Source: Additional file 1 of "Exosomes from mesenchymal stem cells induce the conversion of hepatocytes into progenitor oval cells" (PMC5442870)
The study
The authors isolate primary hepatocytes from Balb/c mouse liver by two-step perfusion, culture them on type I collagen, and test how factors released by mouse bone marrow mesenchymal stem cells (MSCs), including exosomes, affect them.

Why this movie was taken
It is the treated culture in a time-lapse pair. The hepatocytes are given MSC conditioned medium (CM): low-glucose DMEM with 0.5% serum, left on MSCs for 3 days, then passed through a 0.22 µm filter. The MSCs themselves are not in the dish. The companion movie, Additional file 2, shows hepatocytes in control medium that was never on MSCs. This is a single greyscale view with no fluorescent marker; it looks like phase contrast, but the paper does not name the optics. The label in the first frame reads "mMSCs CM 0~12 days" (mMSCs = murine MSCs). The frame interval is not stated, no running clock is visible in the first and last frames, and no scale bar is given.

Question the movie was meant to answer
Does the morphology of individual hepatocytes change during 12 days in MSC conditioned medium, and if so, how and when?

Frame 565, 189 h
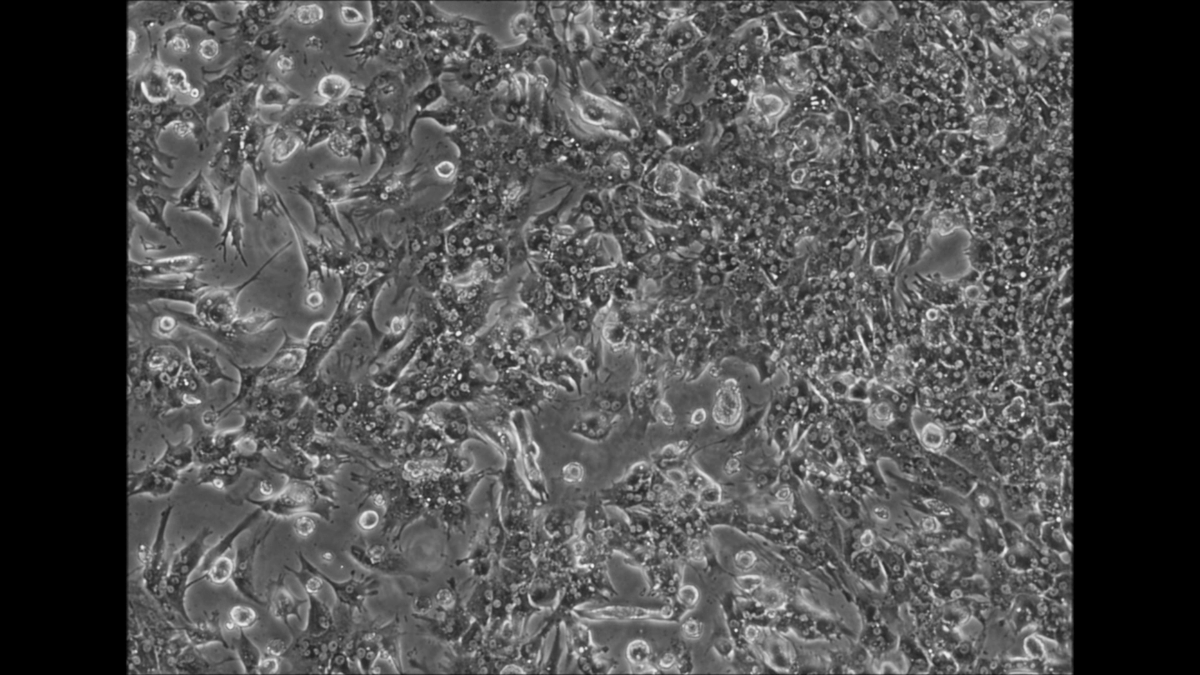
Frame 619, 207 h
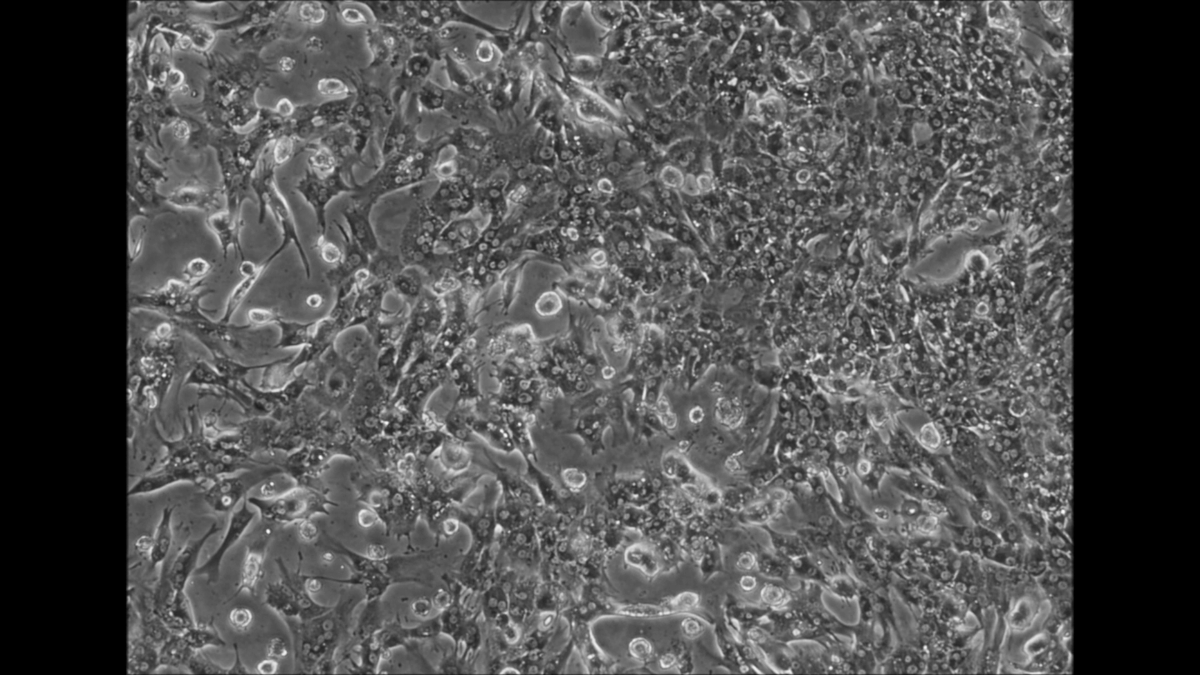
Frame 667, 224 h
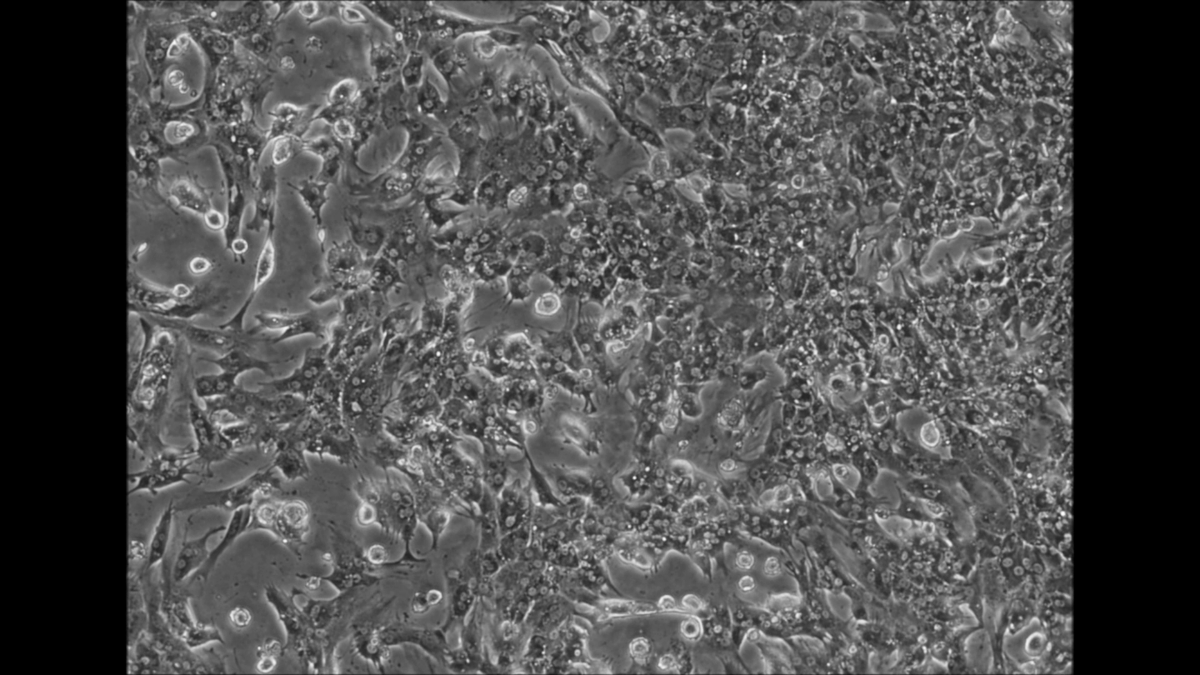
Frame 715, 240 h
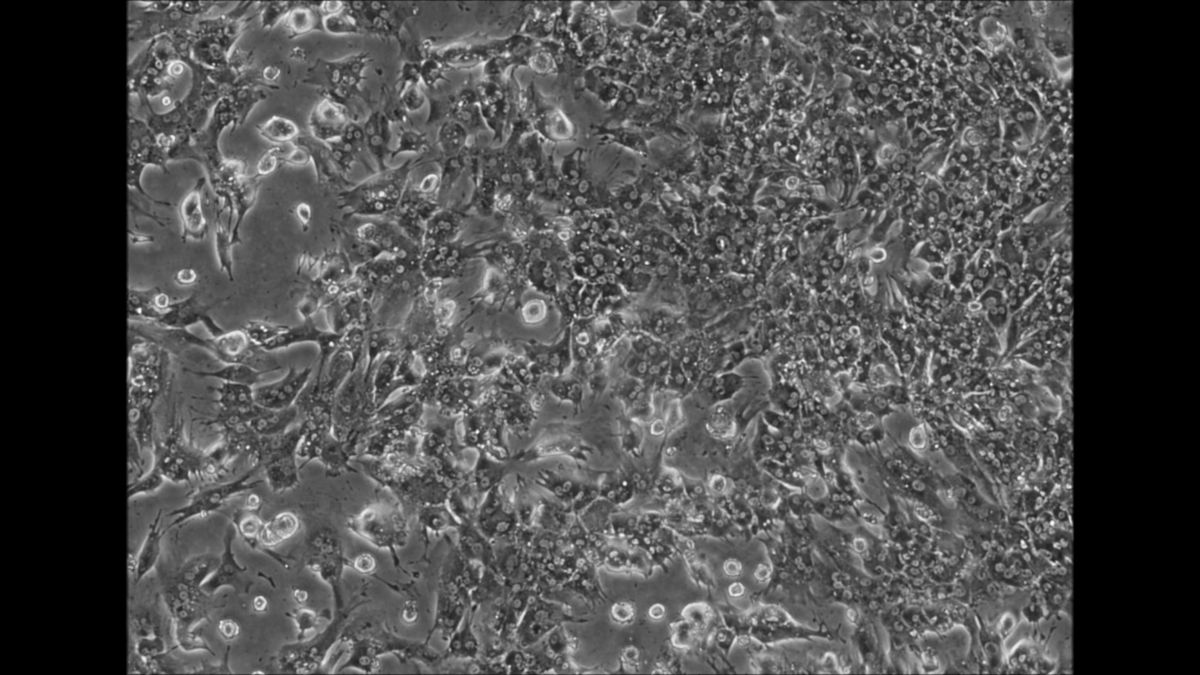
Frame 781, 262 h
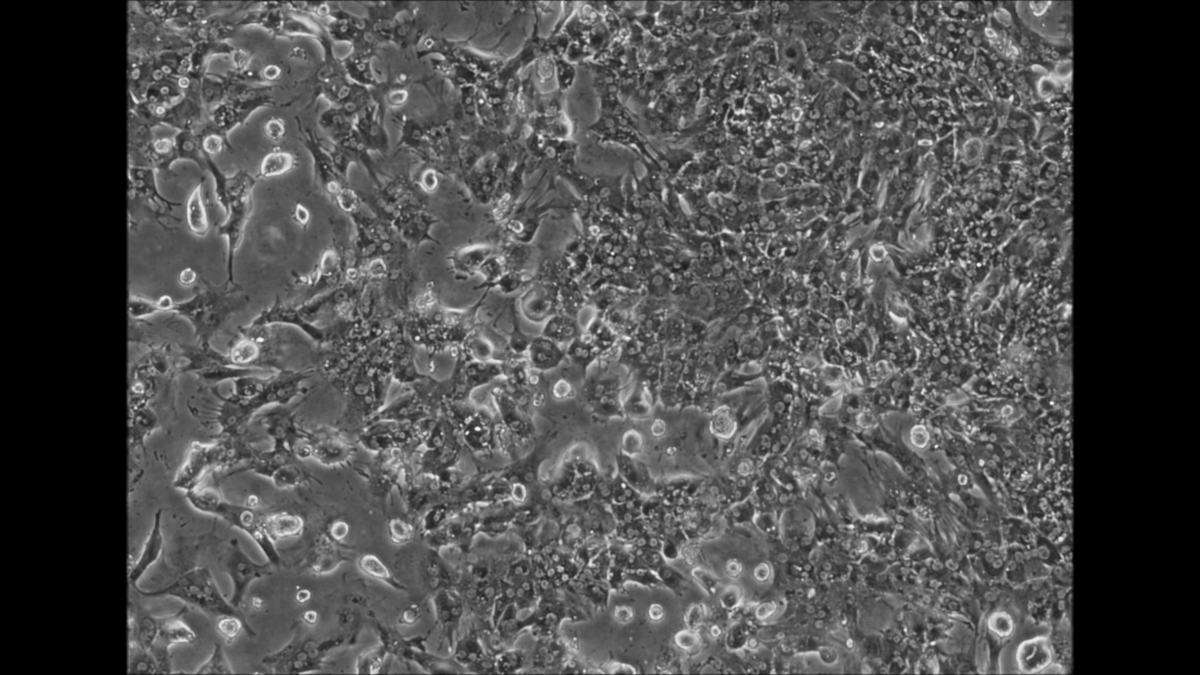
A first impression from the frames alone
A hepatocyte stays round for more than two days, then broadens, relapses and flattens again. Seen, following the notes' tracking: one cell is round from about 191 to 246 h, broadens at 248-252 h, is round at 254 h, then is low and broad to 262 h. Another granular cell loses its bright rim and spreads between 187 and 207 h. Inference: long rounding on collagen can be a viable, reversible low-adhesion state rather than committed death. The time scale is far too long for mitotic rounding. Replacement by a neighbour crawling in is not excluded.

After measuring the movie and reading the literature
Some liver cells round up, then respread
In one culture of liver cells, six of 56 long-tracked round objects flattened again after about one to four days round, and three of those six later rounded up once more on or near the same spot, so for these cells being round was neither permanent nor committed death.

The tests that would settle what these cells are, namely hepatocyte labels and live death and adhesion readouts, cannot be run on this movie. The control culture gave no secure cycle, 0 of 85 long ring tracks against 3 of 56 here, too few to show an effect of the medium. What follows is about shape in a handful of cells.

Cells that round up on collagen are usually read as dying, dividing or, in this paper, converted into small oval progenitors. The listed cell is real: a retracting bright cell at 191 h, a closed ring until 246 h, broad at 248-252 h, a ring again in one image at 254 h, then low. Images are 2 h apart, so each change appears as a jump. The dome in the central gap also flattens, by about 186-188 h.

The main doubt, replacement by a neighbour, is better answered by two other cells. One in an open gap is round from 252 to 275 h, flat at 277 h, round at 279-281 h and flat from 283 h; its ring returns about 1 px away beside specks that stay put. Another is round from 216 to 268 h, flattens, and is round at 286-288 h within 9 px. Three more flatten once, one of them some 20 h after blebbing. Neighbouring rings and sharpness hold steady, and 23-94 h of rounding without daughters is not mitosis.

I accept that at least these cells can reverse. Viability follows by inference from spreading. Hepatocyte origin is likely but unmarked, and macrophages can look like the smaller rings. Low adhesion as a cause is untested.

Two measurements limit the claim. An automatic search for ring loss and return flags 23 of 40 lost tracks here and 37 of 80 in control, but on viewing most are detector flicker, so it does not separate the cultures. Some control domes also flatten once. Control rings vanish in numbers at three or four of five apparent handling events, yet most survive each main one, so they cannot be called dead.

The paper describes a one-way change and shows a return to epithelial shape only after a switch of medium; its stills do not follow single cells. The nearest report is recovery of blebbed mouse liver cells after ethanol washout. New here is only a slow, repeated version without an added toxin, in three cells. Its use is as a caution: a round cell in a still image need not be converted or dying.

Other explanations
(1) Replacement by a crawling neighbour: unlikely for B and C (open gaps, fixed specks, 1-9 px return); possible for A's final flat phase and for E, at a crowded edge. About 15% overall.
(2) Focus or display: excluded for A-C by unchanged neighbour rings and steady sharpness. Under 2%.
(3) Mitosis: 23-94 h round and no daughters. Under 2%.
(4) Macrophages or other non-parenchymal cells: small round or small flat macrophages are described in mouse liver cultures (PMC9775184). About 30% for at least some of A-F, most for small D; no marker can decide.
(5) Reversal of executed apoptosis: fits E only, 1 of 6; blebbing can be contractility alone and no caspase was measured. About 10%.
(6) Medium exchange or handling promotes rounding: round counts go from 19 to 35 after f565 and from 25 to 46 after f715, but not after f427 or f853. About 20% as a contributor; flattening is not timed to it.
Side measurement: in control, 12/40 and 15/35 established rings vanish at the jumps f607 and f823, 5/10 at f397, 5/36 at f703, yet 0/26 at the small jump f487. In CM 0/3, 2/14, 0/26 and 0/31 vanish at its jumps. Most control rings survive each event, and handling and density were not matched, so this does not show that control round cells are dead.

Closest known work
PMC9293995 (nearest, opened in passages): mouse primary liver cells shrink and bleb in 4.5% ethanol for 5 h and regain flat shape within 24 h of washing, followed live. Same: blebbing, rounded mouse liver cells respread on the dish. Differs: toxic trigger and its removal. Left as new here: days-long rounding and a second rounding without an added toxin, in 3 cells.
PMC5442870 (source, opened): rounding in CM, and epithelial shape again after a medium change; no reversal in the same medium.
PMC10165398 (opened in passages): HeLa interphase rounding by actomyosin after enzyme detachment; cells can respread; minutes, different cell.
PMC9775184 (opened in passages): round and flat macrophages in mouse liver culture; bears on identity only.
PMC11096382, PMC5517567 (abstracts in search only): hepatocyte dedifferentiation in culture; reversible rounding not mentioned. PMC6170572 (search only): anastasis review.

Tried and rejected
Automatic cycle counting was rejected because most flagged returns are flicker. Automatic end-of-track classification was rejected: tracks #56, 99, 213, 251 and 280 drift to nuclei, halos or edges. The seven CM endings left unviewed at first were then viewed and added no clear respreading. #99 and #272 change dome shape and #425 merges with neighbours; none is counted. Control #467, 529, 272 and 364 are not secure cycles: #529 loses its ring at handling and a different-looking spread cell then rounds; #272 and #364 are low domes that flatten or change shape once. The single flattening of such domes in control means that flattening itself may not be specific to CM. Eight title-and-abstract searches found no report of days-long spontaneous round-flat cycling in hepatocytes, a weak negative.

